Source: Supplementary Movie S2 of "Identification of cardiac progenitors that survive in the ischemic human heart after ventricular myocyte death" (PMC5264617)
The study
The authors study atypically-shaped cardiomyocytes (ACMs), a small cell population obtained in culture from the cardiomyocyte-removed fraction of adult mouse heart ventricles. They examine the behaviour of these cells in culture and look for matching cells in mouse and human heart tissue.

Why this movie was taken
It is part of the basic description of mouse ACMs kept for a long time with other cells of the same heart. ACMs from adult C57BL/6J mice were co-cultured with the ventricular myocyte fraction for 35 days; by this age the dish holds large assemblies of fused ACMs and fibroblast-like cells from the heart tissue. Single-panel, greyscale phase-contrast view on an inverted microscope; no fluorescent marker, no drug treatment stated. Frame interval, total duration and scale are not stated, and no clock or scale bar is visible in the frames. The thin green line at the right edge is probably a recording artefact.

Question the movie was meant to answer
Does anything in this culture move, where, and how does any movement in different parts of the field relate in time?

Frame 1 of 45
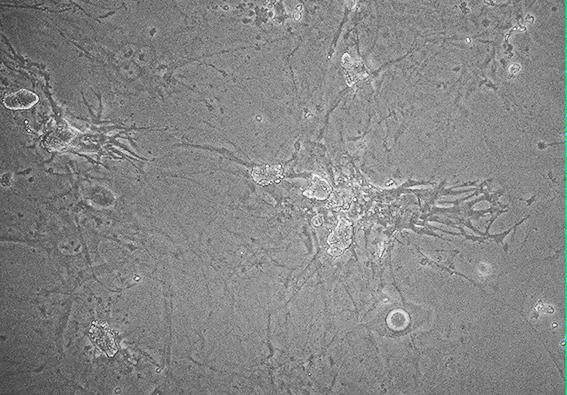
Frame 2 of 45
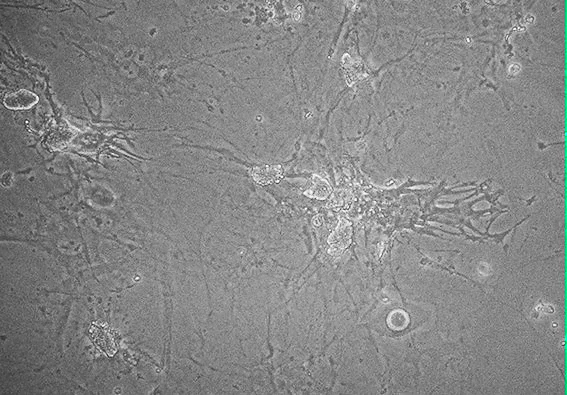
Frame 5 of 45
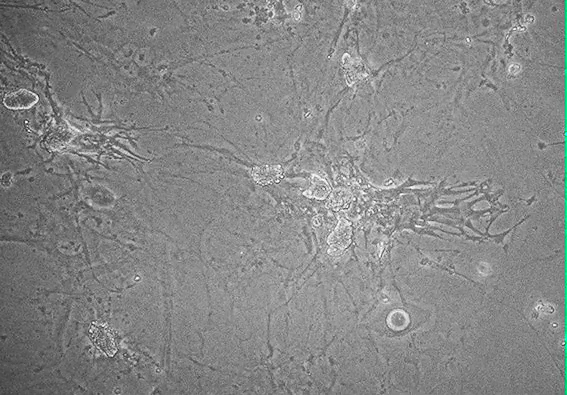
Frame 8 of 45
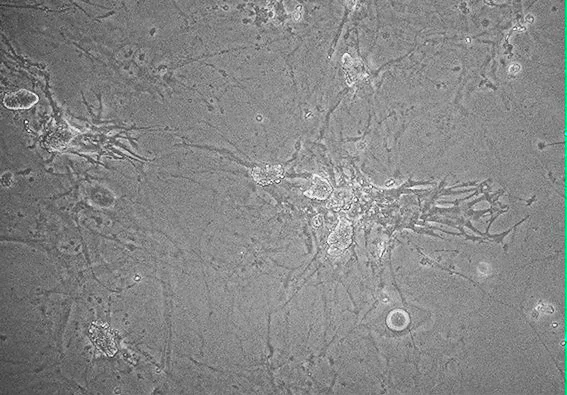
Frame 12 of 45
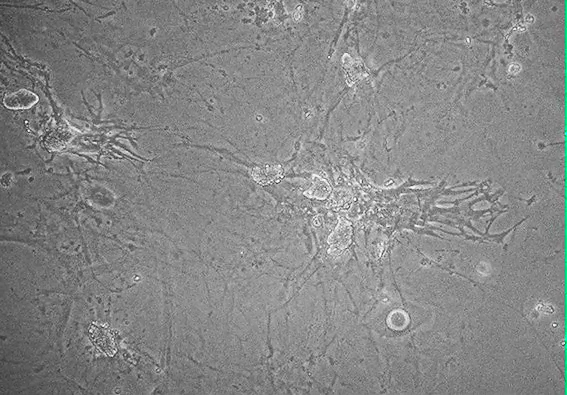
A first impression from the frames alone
Two neighbouring assemblies in one dish contract at clearly different rates. Seen: the smaller assembly draws its process bundle inward only at about frames 2-4 and 29-31, while the core bodies of the large one move toward the fan and back through several cycles (contracted side near 2, 8, 14-18, 23, 29, 38 and 45). At least five contracted phases of the large one pass with no response from the smaller. Known: cardiomyocytes joined by working gap junctions normally share a rhythm. Inference: after 35 days, with fine processes in the gap between them, each assembly still has its own pacemaker, so a shared bed of fibroblast-like cells does not synchronise them. This answers the movie's question directly. The limit is about 16 distinct images, since each is held for roughly three frames.

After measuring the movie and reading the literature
Two neighbouring heart-cell assemblies beat independently
In one 35-day mouse heart-cell culture, a small clump of beating cells twitched in only 2 of the 7 sampled swings of a larger clump beside it, so no shared beat is seen; the paper's own movie legend already says the two beat individually.

Adult mouse hearts yield rare beating cells, called ACMs, that fuse into assemblies over weeks in culture. In this movie two such assemblies sit in one sheet of fibroblast-like cells, and the question is whether the sheet ties their beats together. What can be said concerns one pair in one dish; its cause was not tested.

The movie contains only 16 separate exposures. In two of them, frames 2-4 and 29-31, the core and process bundle of the small left assembly move toward one another, 16-19 times the resting scatter. The large central assembly shifts to its fan side in seven sampled visits, and 5 of the 7 pass with the small assembly at rest. Static landmarks rule out drift, and the two movements separate in space. The first reader's description is confirmed.

The interpretation is partly secured. Sparse sampling could make one shared rhythm look like two. The large assembly fits a steady rhythm of 0.413 cycles per exposure, or an alias; against it the two twitches fall 0.28 cycle apart, with twitch-free exposures between them. When beats were allowed to wander, at most 2.8% of fitting rhythms left room for a fixed delay, rising to 5-9% with strong wander. Some results speak the other way: the rhythm fit weakens if exposure times are taken from the frame holds, both twitches fall on fan-side exposures (chance 0.23), and a faint correlation of 0.52 remains outside the twitches. Intermittent coupling is therefore not excluded. Separate pacemakers remain the best explanation, at about 80%. Actual rates cannot be given.

Both twitches also drag the sheet to the western edge of the large assembly, while its own pull dies out before reaching the small one. Mechanical contact is present without a visible lock; subtle resetting is untested.

In Movie S1, the only other movie, the upper-left unit beats three times and two of those occur while the other units rest; the third overlaps lower units.

The paper already reports this. Its legend says the two assemblies are "beating individually", and Fig. 1e marks both. The Results use "synchronous rate", which suits behaviour within one assembly but not between these two. Cx43 was found only in ACMs, a plausible reason for electrical isolation. Elsewhere, one bridging fibroblast can synchronise two cardiomyocytes, though adding fibroblasts slows propagation, and ACM arrhythmia varies from cell to cell. The finding is real, expected and already stated; only measurements are added.

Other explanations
1. Same rate with a fixed delay, hidden by sparse sampling (about 10%). For: 0.429-0.434 cycles per exposure isolates the two twitches in one arc, R2 0.69-0.79; some jittered rhythms do so too. Against: best fits exclude it, and large-assembly states close to those at the twitches (rms 0.11-0.15 px) recur without a twitch. The test has power: at the best rhythm only 16 of 120 possible twitch pairs would pass as locked, and the seen pair does not. 2. N:1 or intermittent coupling with dropped beats (about 9%). For: 2 of 2 twitches on the fan side, weak r = 0.52. Against: the 0.28-cycle shift argues against a constant N:1 phase, but with one interval, intermittent coupling cannot be excluded. 3. Left motion is passive pull from the large assembly (under 1%): refuted by convergence of left core and bundle and by the displacement profile. 4. Drift or compression artefact (under 1%): refuted by static landmarks and noise SD.

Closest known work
Nearest is the source itself, PMC5264617 (opened by passages): same movie, same statement, no numbers; only the measurements are left as new. PMC3123623 (opened by passages): two cardiomyocytes with independent rhythms synchronise once bridged by one fibroblast; more fibroblasts slow propagation and synchrony is lost and regained. Same question, but a deliberate short bridge. PMC9313223 (opened by passages, ACM review, same group): ACM automaticity with arrhythmic events whose frequency varies from cell to cell, and pulling of attached cells without fusion; no two-assembly comparison in the passages read. PMC6811548 (opened by passages): guinea-pig sinoatrial-cell clusters synchronous within clusters, and combining with time; different cells. PMC517946 (abstract only, search result): two isolated myocytes beat independently until they touch through microchannels.

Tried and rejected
Drift or compression as the cause: rejected by static landmarks. Passive pull of the left assembly: rejected by convergence and displacement profile. My first phase test used the wrong exposure for the second twitch (index 9, not 10); its lock result is discarded and a check is the corrected test, a check adds jitter. Left-large r = 0.52 outside the twitches: left motion there is at noise level (SD 0.074 px), so it may be a slight tug, but it counts against full independence. Not possible: absolute rates (no clock) and a resetting test (two twitches only).

